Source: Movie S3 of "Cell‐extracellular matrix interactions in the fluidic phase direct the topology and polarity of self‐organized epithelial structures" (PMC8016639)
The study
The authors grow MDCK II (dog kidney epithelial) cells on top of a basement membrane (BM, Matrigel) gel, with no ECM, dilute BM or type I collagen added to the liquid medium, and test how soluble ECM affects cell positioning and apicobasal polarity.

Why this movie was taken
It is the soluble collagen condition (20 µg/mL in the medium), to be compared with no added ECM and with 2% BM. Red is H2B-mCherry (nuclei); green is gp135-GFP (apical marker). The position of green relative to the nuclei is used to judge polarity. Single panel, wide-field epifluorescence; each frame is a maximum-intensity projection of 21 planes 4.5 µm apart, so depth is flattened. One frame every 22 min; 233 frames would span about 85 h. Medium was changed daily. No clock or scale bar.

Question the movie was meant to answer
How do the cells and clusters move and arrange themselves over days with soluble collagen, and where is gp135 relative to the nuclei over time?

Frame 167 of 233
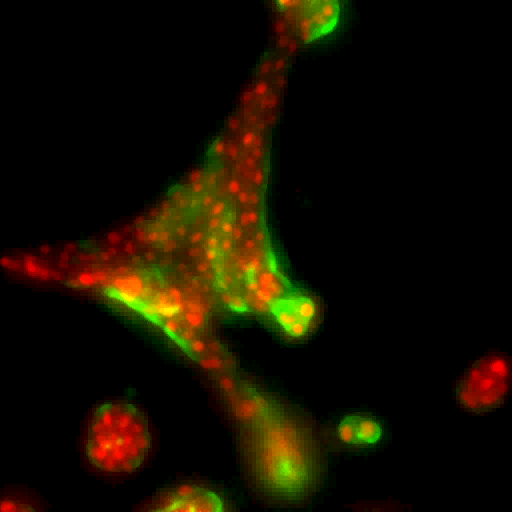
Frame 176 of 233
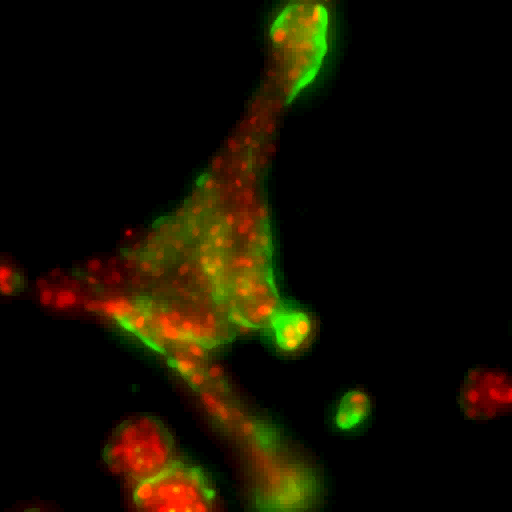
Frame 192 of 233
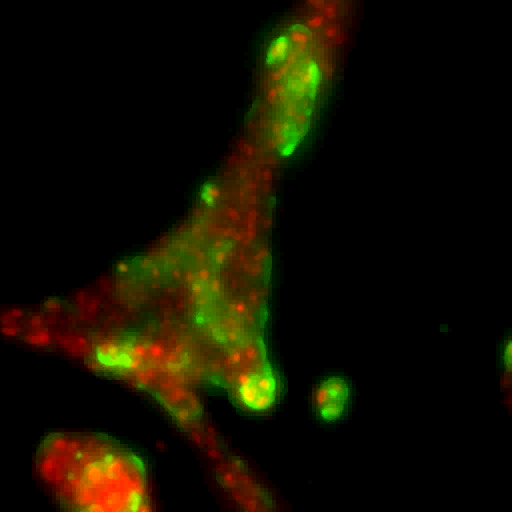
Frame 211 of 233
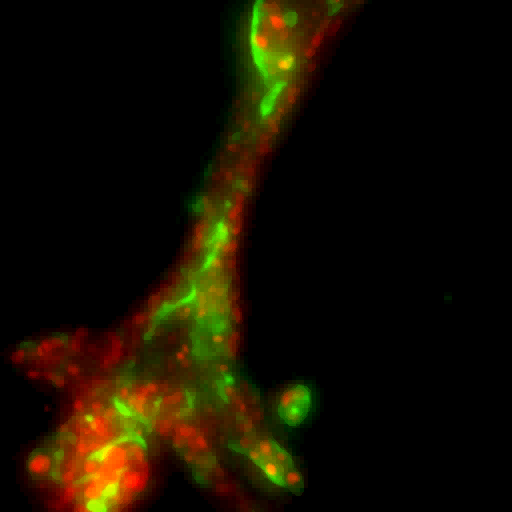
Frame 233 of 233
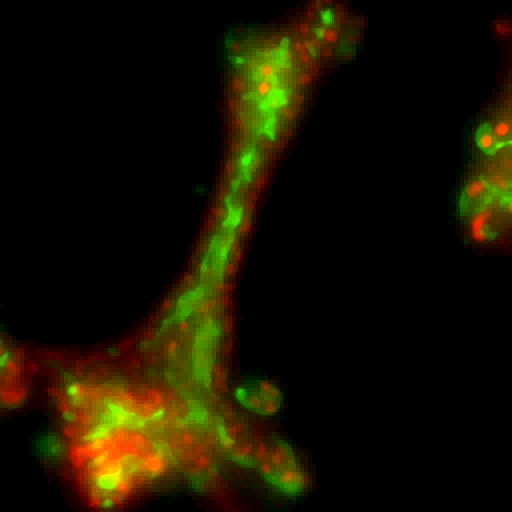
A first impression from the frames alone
The central gp135 strand is assembled from separate segments that join along the neck. Frames: a bright internal segment appears where the neck meets the body (206) and branches (211). The cap has its own line (211-213), separate spots and short bars lie along the neck between them (219), and these link into a nearly continuous strand by 226-233 while nuclei form rows on both sides. Established: tubes can form by several small apical sites opening and coalescing, or by a sheet folding. Inference: discontinuous segments joining last in the thinnest part favour several initiation sites, or patchy fold closure, over one front growing from one end. The final rows of nuclei flanking a gp135 core resemble a tubule precursor, but no lumen is resolved.

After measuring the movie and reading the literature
Apical strand joins from two places
In one kidney-cell cord grown with soluble collagen, the apical marker gathers in the middle near the body and in the upper cap before it does so in the thin neck between them; the paper already shows this two-place start, and one of the neck's extra spots can be followed back to the cord's edge.

What is missing comes first: no z-sections, no junction or lumen marker, and no test of whether cells move inwards with gp135 (the script failed). There is one collagen movie and one cord, so every statement below is 1 of 1.

The first reader saw the gp135 core appear as separate pieces that join along the neck. That sequence is real. One bright segment arises at the body junction at about frames 200-202, a second belongs to the cap, and the neck has no central strand until about frame 213. The longest gap shrinks from about 100 px (203-212) to 43 (219), 9 (225) and 0 (228) at a moderate threshold; gaps of 5-9 px return at 230-233, and at a higher threshold the strand is still beaded at the end. No splice or large shift falls in this interval.

Just above the body, green is centred by frames 194-197, and in the cap earlier still; the neck follows at 208-217. That contradicts one front from one end. It does not show two smooth fronts: y=180 crosses before y=195, the mid-neck ratios are weak before 216, and timings at y=135 and 165 change by 9-11 frames with the mask.

Several midline initiation sites are possible but not needed. Before centring, neck gp135 lies at the edges. One isolated spot was followed, with a 5-frame detection gap bridged by eye, from 0.93 to 0.51 of the width. A left focus faced it and the separation across the axis fell from about 46 to 17 px, but the left focus moved along the axis and faded at about 0.18 of the width, so 1 of 2 foci reached the midline. With the tip of the lower strand they make a Y. Other beads appear as the lower segment breaks up. I infer patchy inward redistribution of an outer apical surface; sheet folding, trafficking, rolling and a surface groove are not separated.

The source paper has the main point. Figure 2D marks two local starts, apparently on this cord, Figure 2E displays the joining, and the text says gp135 turns over from boundary to centre. Multi-lumen tubules are reported in suspension. Inward folding of MDCK sheets into a lumen in collagen is also published (PMC4149355). The no-ECM and 2% BM movies form no such cord.

The finding is a confirmed, already reported event; what is added is frame-by-frame timing and the edge origin of one neck bead. Confocal sections with ZO-1 and a membrane label at the stage of frames 205-220 would decide the mechanism.

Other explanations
1. Several independent midline initiation sites that coalesce (about 25%, as the alternative to edge origin). For: beads at 216-222; y=180 centred before y=195. Against: 1 bead followed to the edge, others seen by eye to come from break-up of the lower segment at 216-218. Not excluded, especially near y=140-165.
2. The remaining 15% covers projection effects: (a) the cord rolling about its axis; against it, two foci approached across the axis at constant width, but foci on opposite faces would do this too; (b) focus hiding parts of one strand; against it, green at the gap sat at the edges first, though the small gaps after 225 depend on threshold and may be this.
3. A cell-level question separate from these: membrane trafficking (gp135 removed outside and delivered inside) versus movement of a folding cell sheet. Nothing measured separates them; about even.
4. Display scaling or stage jumps: rejected for 193-233, since ratios and positions carry the result.

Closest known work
PMC8016639 (source, opened): nearest; apparently the same cord, the same two starts and edge-to-centre conversion. Left as new: only per-frame timing and one bead traced to the edge. PMC4149355 (opened, passages): MDCK sheets between collagen gels fold from the periphery inwards into a lumen, apical gp135 facing inside; same direction and cell type, but a flat sheet under a gel, not a coalesced cord with dilute collagen. PMC13405224 (opened, passages): MDCK spheroids return from apical-out to apical-in by apoptotic cavitation, a different route. PMC9753465 (abstract only): cadherin centralises apical sites in de novo cavities, relevant to rival 1. PMC7008250, PMC13680966 (abstracts only): zippering versus multiple "buttoning" contacts in neural tube closure; analogy only.

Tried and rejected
Counting pieces along the neck: depends on threshold (1 to 6 in one frame), so longest gap and central/flank ratio were used. A single front from one end: contradicted in this cord by both ends centring before the neck. A smooth march of two fronts: not supported in detail. Left/right displacement of nuclei by image correlation: failed with a library error, not rerun. Pieces in the 2% BM movie: viewed, not measured. The looser and stricter masks agree on the ends but differ by 9-11 frames at y=135 and 165.

